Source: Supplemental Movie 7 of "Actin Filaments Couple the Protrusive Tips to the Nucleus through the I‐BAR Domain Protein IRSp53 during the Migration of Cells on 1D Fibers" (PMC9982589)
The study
The authors grow U251 human glioblastoma cells on single suspended polystyrene fibers coated with fibronectin, and test what the membrane-curvature protein IRSp53 does in spreading, protrusion, force and migration. They compare wild-type cells, CRISPR IRSp53-knockout cells and knockout cells given IRSp53 back.

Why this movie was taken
It belongs to a set filmed to measure actin movement near the leading edge on 135 nm fibers, 500 nm fibers and flat glass. The label reads 135 nm fiber, U251 IRSp53-KO + GFP: a knockout cell expressing GFP alone, the control for GFP-IRSp53. Single 3D view from a lattice light-sheet microscope. Colours are a heat map, by the paper's figure, of Halo-tagged actin sparsely labelled with TMR dye (dark to purple to white, rising intensity). The black dashed line in the first frame is not explained; it probably marks the fiber. Printed clock 0:00:00 to 0:01:39; frame interval not stated. Scale bar 4 µm.

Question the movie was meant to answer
Does the actin signal move within this cell on the fiber, and if so where, in which direction and how fast?

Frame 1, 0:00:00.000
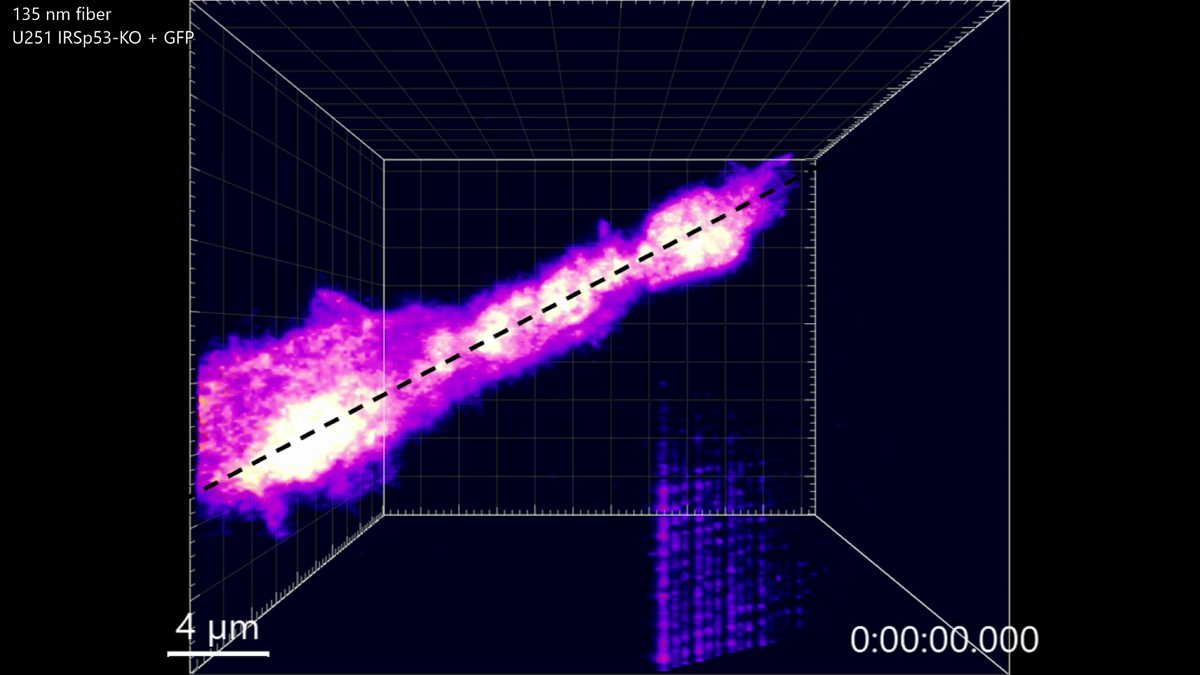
A U251 glioblastoma cell is stretched along a suspended fibronectin-coated fiber, where adhesion is confined to a narrow, sharply curved surface. In migrating cells generally, actin polymerizes against the leading membrane while membrane tension and myosin II pull the network back, giving retrograde flow; adhesions resist that flow and turn it into traction. IRSp53, an I-BAR protein, binds curved membrane and recruits actin regulators such as WAVE and VASP. This knockout has only GFP in its place, so the movie tests how actin moves when that link is missing. Halo-actin is sparsely labelled so that speckles can be followed, although it reports both monomer and filament.

At the start, the cell has a broad body, cut off by the imaged volume, that narrows into a protrusion extending some 15–20 µm along the probable fiber line. Actin is concentrated in a large mass at the protrusion's base, in smaller patches along its axis, and in a swelling behind the tapered tip. These may be denser cortex or bundles gripping the fiber, but thicker cytoplasm would also look brighter in this 3D view. Short projections leave the sides, so knockout cells can still make small protrusions. One frame cannot reveal flow; the patches and swelling are the landmarks to track.

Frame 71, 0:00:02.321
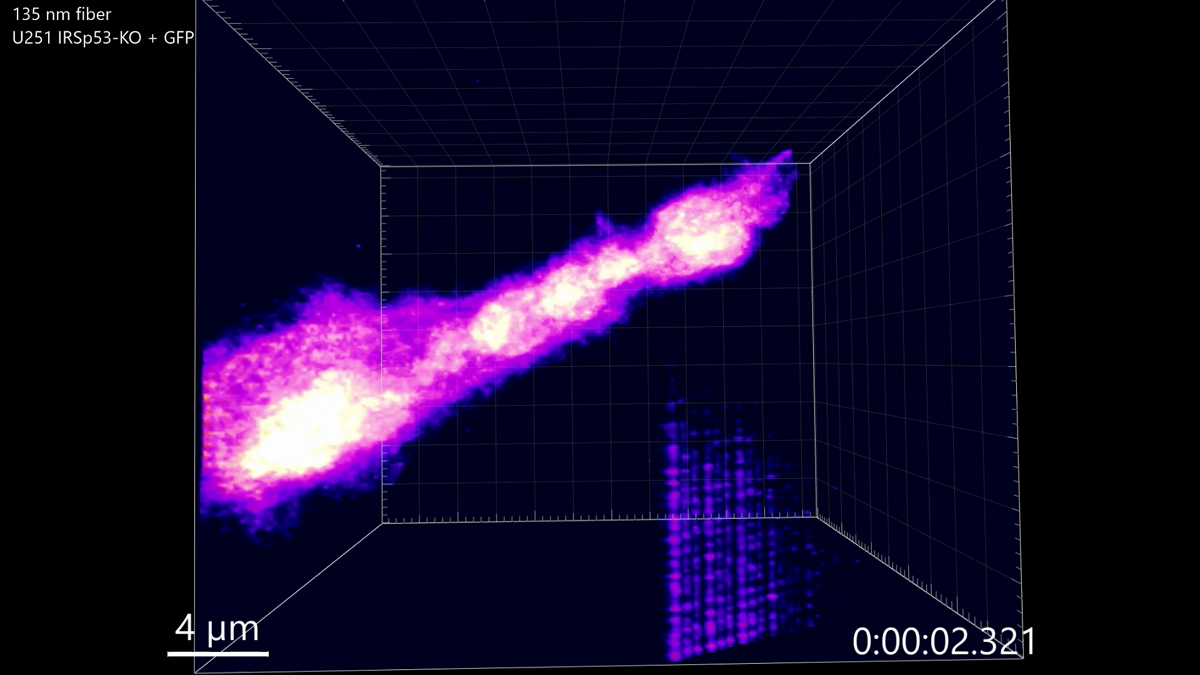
The knockout cell's actin holds its overall arrangement over these 2.3 s, with no convincing flow along the fiber. The large mass at the protrusion's base, the patches along its axis and the swelling behind the tip keep their order and approximate spacing, and the tip neither clearly advances nor retracts. The viewpoint has rotated between frames, so small shifts, the broader look of the basal mass and the less distinct spike beneath it cannot be read as actin movement or retraction.

Stable patches are expected on this timescale: retrograde flow in other migrating cells is often tens of nanometres per second, which would give only about 0.02–0.2 µm here. Filaments could therefore be turning over or sliding within patches that stay put. The axial patches look more discrete now, but this could reflect the new angle and the missing dashed line as much as local assembly. The result neither shows nor rules out slow flow without IRSp53.

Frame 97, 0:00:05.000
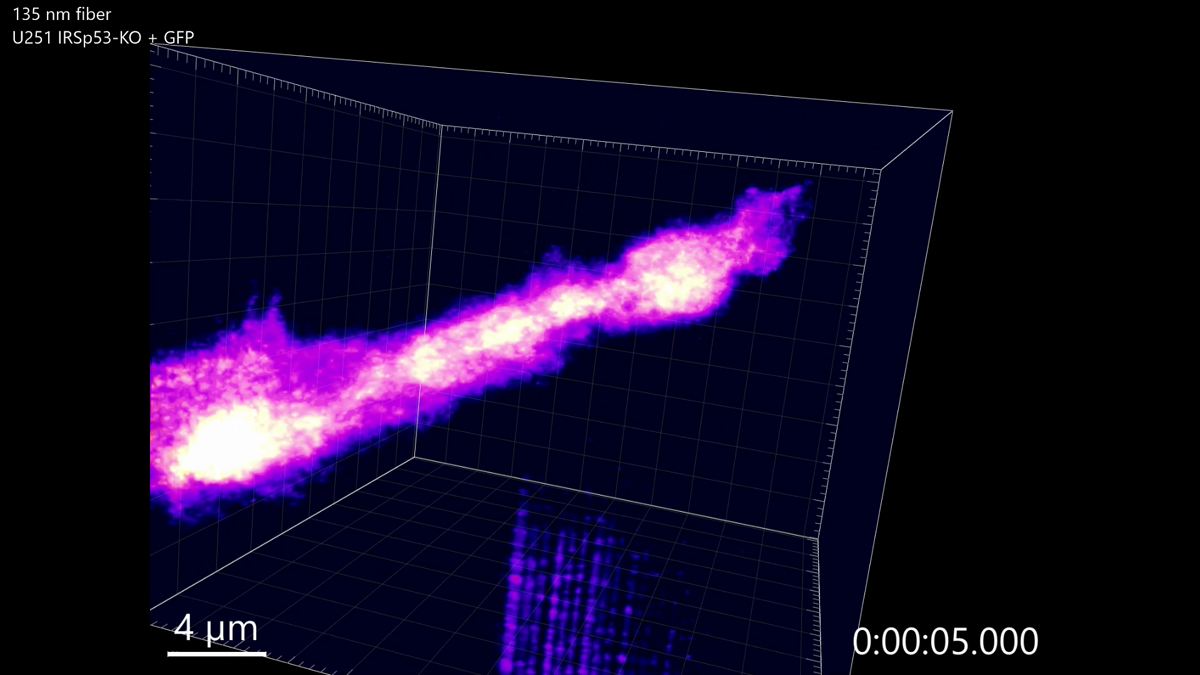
The knockout cell's actin shows no net movement along the fiber over these 2.7 s. While the viewpoint barely changed, the basal mass, axial patches and distal swelling kept their positions and the tip held its length; the patches changed slightly in brightness and outline, which fits filament turnover, diffusing monomer or noise. The clock then stops at 5.0 s while the view turns, so the patches' merging into a more continuous band and the basal mass's more compact look come from the angle. The earlier impression of discrete patches therefore says little about local assembly. The swelling persists through the turn, so it is a real bulge of thicker or actin-richer cytoplasm.

The body near the base carries two thin, filopodium-like spikes, roughly 1 µm long. They are faintly visible before the turn and clearer after it, so their growth is uncertain. If they are filopodia, formins, Ena/VASP proteins or other I-BAR proteins could be supporting them without IRSp53, though they might equally be retraction fibers.

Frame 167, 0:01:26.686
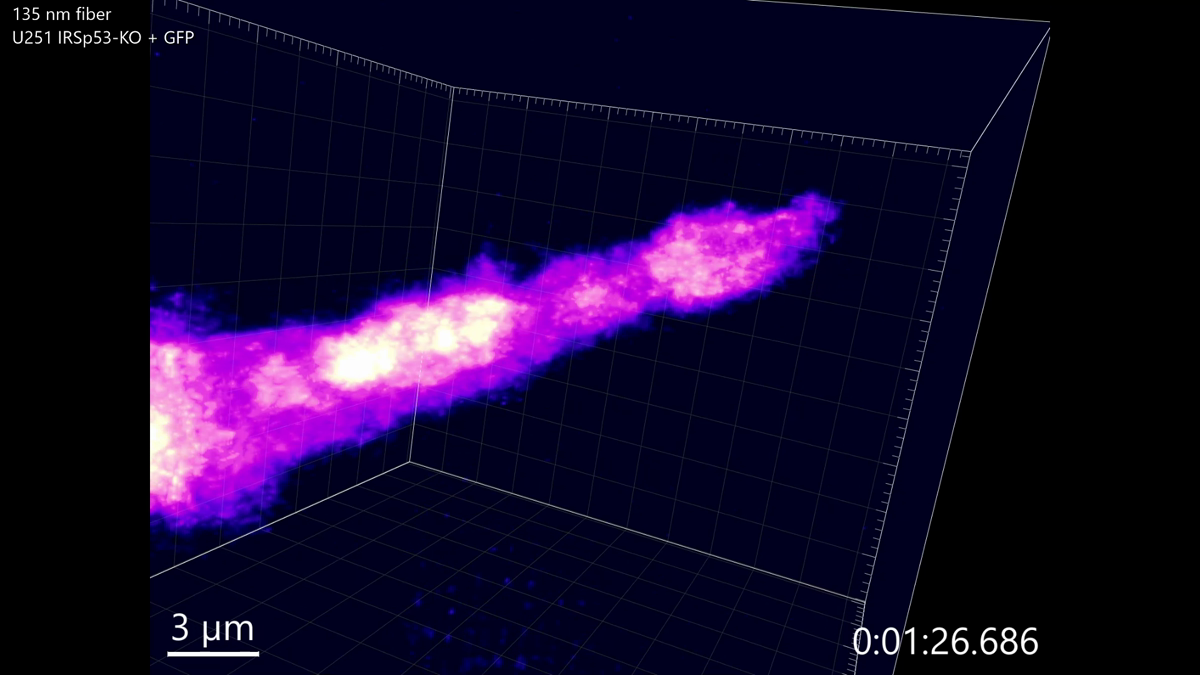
The knockout cell's actin redistributes between fixed sites while its front extends, retracts and partly re-extends along the fiber. From 9 to 24 s the distal swelling dims, a patch about 4-5 µm behind it brightens in place, and the tip draws out into a thin process about 1 µm farther. By 48 s the tip has retracted nearly 2 µm, and the dimmer actin behind the patch has brightened until the two form one long band. The band's front then fades, so its front edge recedes roughly 2.5-3 µm by 71 s, yet its rear edge stays put to within about 0.3 µm. Brightness thus shifts toward the body without an accumulation travelling there. Assembly behind with disassembly in front, or actin-rich cytoplasm passing between sites, fits better than one mass carried by retrograde flow, though slow filament flow could run inside.

A dimmer bulge stands behind the tip again by 63-87 s, so the swelling site can empty and refill. The tip advances again to about 71 s, then falls back and ends about 1 µm behind its position at 9 s, probably because assembly there is not secured by lasting adhesion. Most of the basal mass and its spikes left the view with the zoom.

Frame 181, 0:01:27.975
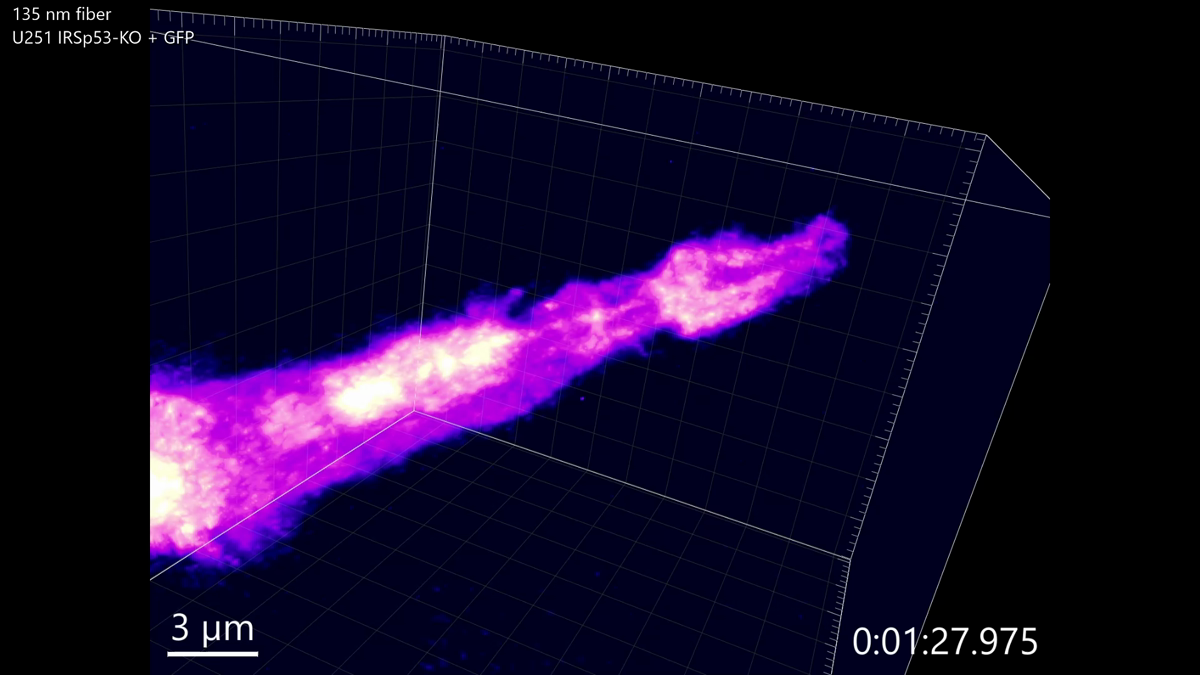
The knockout cell's axial actin stays at its station while it fades unevenly. The clock runs on to at least 95.8 s and later reads 88.0 s, so this frame is only 1.3 s of cell time after the last one. By 95.8 s the accumulation near the cell body has moved less than about 0.2 µm along the fiber, but its front part has dimmed, leaving a compact bright spot at its rear. Local disassembly, or actin-rich cytoplasm leaving the front part, could do this; carriage toward the body would have moved the whole accumulation.

The front end still remodels: by 94-96 s the distal bulge has narrowed on its tipward side while the tip barely moves, perhaps as actin disassembles or cytoplasm drains rearward. Its fuller shape here is the earlier state, not a recovery. From this angle, actin-rich edges flank a dimmer middle, suggesting cortex or bundles around a less actin-rich interior, though the turned view may create that impression.

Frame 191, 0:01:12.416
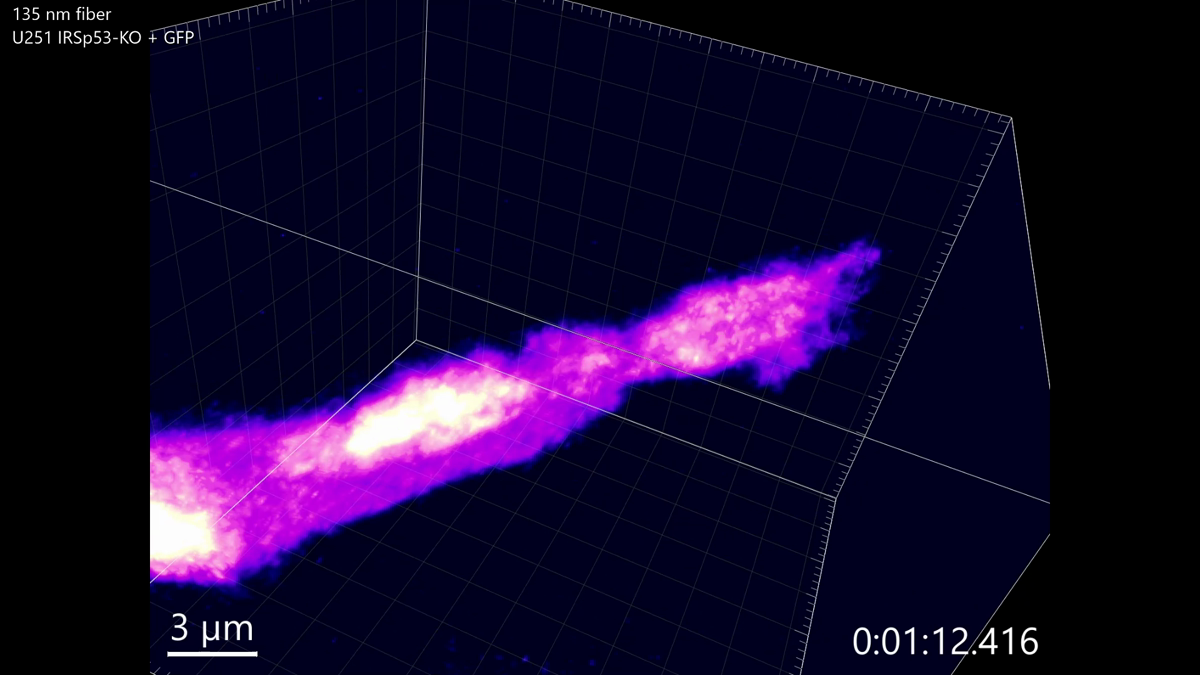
The knockout cell's front appears to compact between 72 and 88 s while its main axial accumulation stays near the cell body. The clock now runs backward, so this frame shows the cell 15.6 s before the last note. Read forward, a broad, finely speckled distal region with a small side lobe near the tip becomes a shorter, brighter bulge; the lobe is much reduced by 80 s. Its length relative to the rest of the protrusion falls, so uniform foreshortening is not enough to explain it, although the turning view may hide the lobe and exaggerate the change.

Myosin II contraction or lost front adhesion could gather actin this way, as could disassembly of a small lamellipodium-like lobe. If it is one, branched actin can still spread from the fiber without IRSp53. The dimmer middle of the bulge is absent here, so it reflects a later reorganization or the viewing angle, not a stable cortex-and-core arrangement.

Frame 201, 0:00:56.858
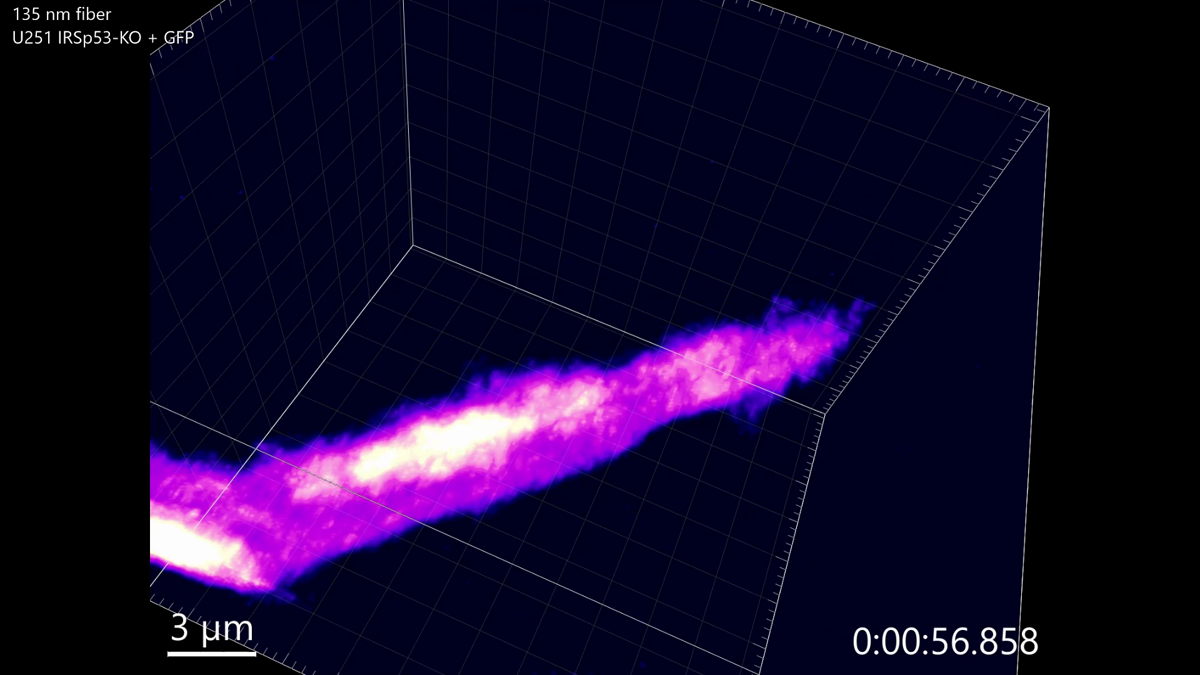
The knockout cell's front seems to push out its side lobe and then fill in, while the main axial accumulation stays near the cell body. The clock still runs backward. Read forward from 57 s, a tapered front has only a faint nub beneath it; by 65 s this is a distinct hook about 1 µm long, and by 72 s the distal region is broad, with actin between lobe and tip. The neck behind it also looks sharper. The later compaction would then be the withdrawal of this spreading.

Arp2/3-driven branching could build such a lobe without IRSp53, perhaps through other WAVE activators, though the turning view may exaggerate its growth.

The axial accumulation changes little in length, by only about 0.5 µm, while the view turns. Its actin is therefore not being carried inward here; what changes is the front of the cell.

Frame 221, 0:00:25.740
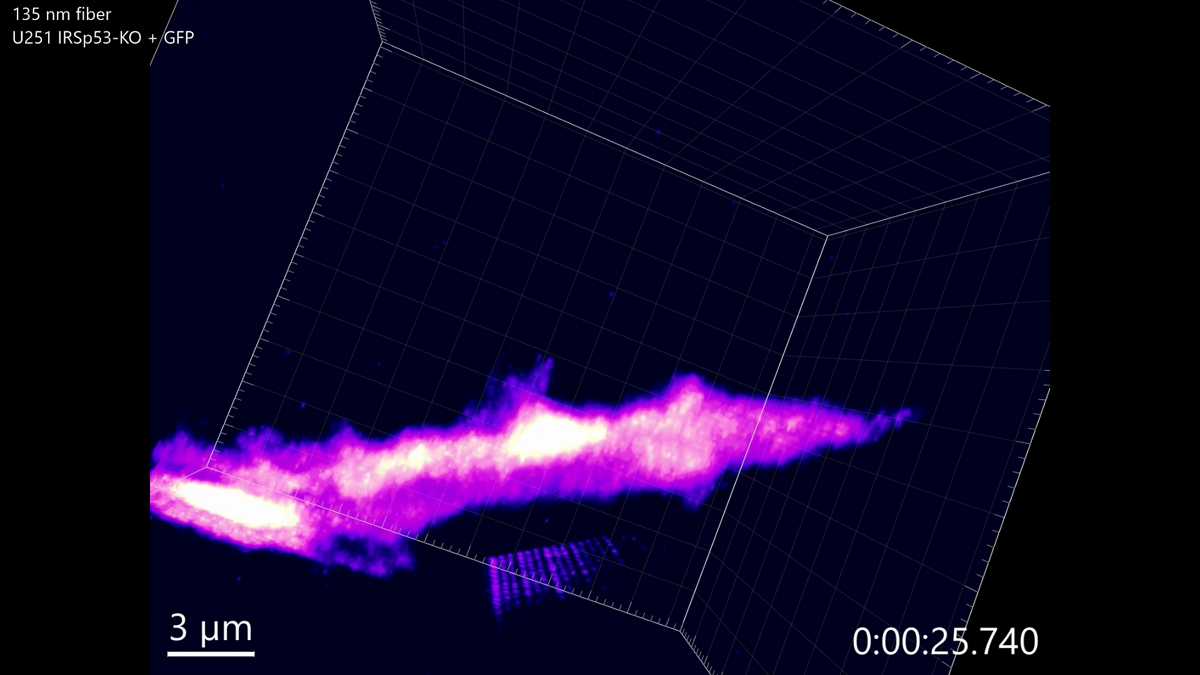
The knockout cell's actin again redistributes along the protrusion rather than sliding rearward as one mass. The clock still runs backward. Read forward from 26 s, a compact bright patch sits ahead of a dimmer one; by 41 s the two are joined but still unequal, and by 49 s they form one elongated band. Its front edge holds until about 49 s, then draws back roughly 2 µm by 57 s. Assembly or cytoplasm gathering at the rear and loss at the front fit this best, though rearward flow could contribute.

The tip withdraws between 26 and 41 s, its distance from the distal swelling falling by about 2 µm as the thin process blunts. The swelling loses its pointed shoulders by 41 s and flattens roughly in place, so its actin did not visibly feed the band. Spikes beside the bright patch and a faint lobe near the body also disappear by 41 s. Withdrawal or disassembly fits, though the turning view may hide some. Ragged lower projections near the tip at 49 s show that side protrusions were already forming there before the later lobe.

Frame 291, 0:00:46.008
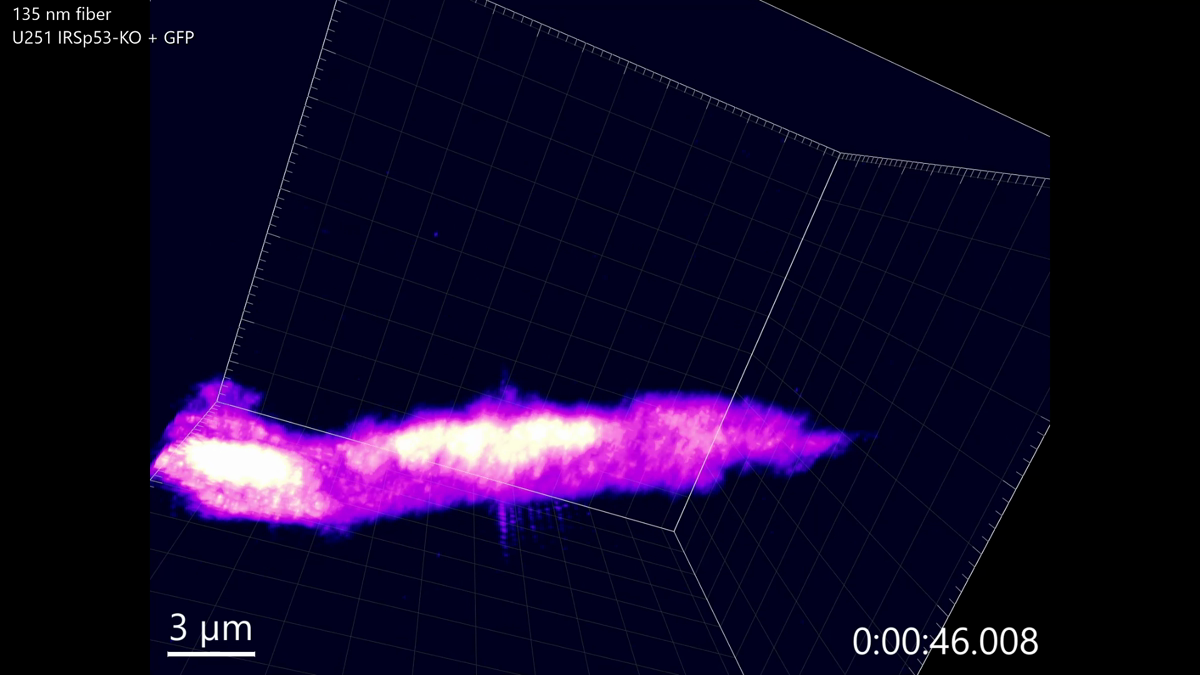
The knockout cell's front extends, then withdraws along the fiber while actin builds up behind it. The clock turns forward near 6 s, and the view is then nearly steady. The tip draws out about 1.6 µm by 17-21 s, then retracts roughly 2.3 µm by 35-39 s, near 150 nm/s, and holds there to 46 s. Myosin II pull with weakened adhesion, or lost tip assembly, could drive the retraction.

Between 10 and 21 s the distal swelling dims as a patch about 4-5 µm behind it brightens in place. That patch then lengthens toward the body and joins the dimmer one by 46 s, its front edge staying put. The swelling's centre and the basal mass move by no more than about 0.5 µm, so local assembly or cytoplasmic redistribution fits better than bulk retrograde flow, though slower filament flow could be hidden inside.

A projection beside the patch, already a low bump by 13 s, lengthens to nearly 2 µm by 21 s and is a stub by 46 s; a shorter spike nearer the body peaks near 17 s and is gone by about 24 s. Knockout cells can thus still form side protrusions, but these are short-lived.

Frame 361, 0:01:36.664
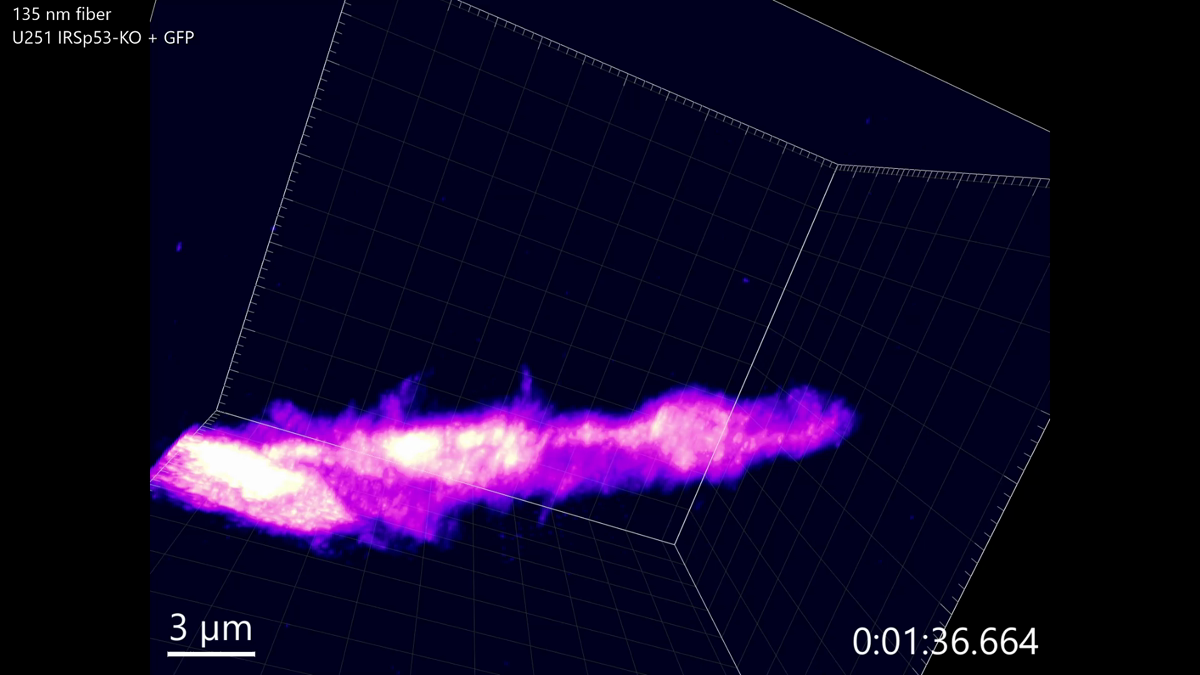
The knockout cell's front extends, then withdraws, while its actin sorts into separate accumulations. The tip advances about 1 µm by 71 s, is back near its starting point by 79 s and slightly behind it by 82-86 s, so early retraction gave way to renewed, unsustained protrusion.

The long axial band dims at its front and loses about 2 µm there, mostly between 57 and 64 s, while its rear stays put; it later dims in place. Disassembly or redistribution fits better than sliding. A neck now isolates the distal swelling, whose centre moves out by about 0.6 µm and then back by about 0.5 µm, which suggests reshaping. Its interior is more telling: across the steady view, from 6 to 97 s, actin texture in the rear of the swelling drifts toward the body at roughly 25 nm/s (about 15-40), whereas texture in the axial patches shows no net drift beyond about 15 nm/s. Retrograde flow in fibroblast and melanoma lamellae runs at 0.05-2.5 µm/min (PMC2535565), so this is probably slow retrograde flow that persists without IRSp53, though moving cytoplasm could mimic it. A strand along the neck may be an actin bundle.

Irregular, roughly 1 µm spikes appear by 97 s, consistent with filopodia forming without IRSp53. The evenly spaced streaks that fade beneath the patch are probably optical and are distinct from these spikes.

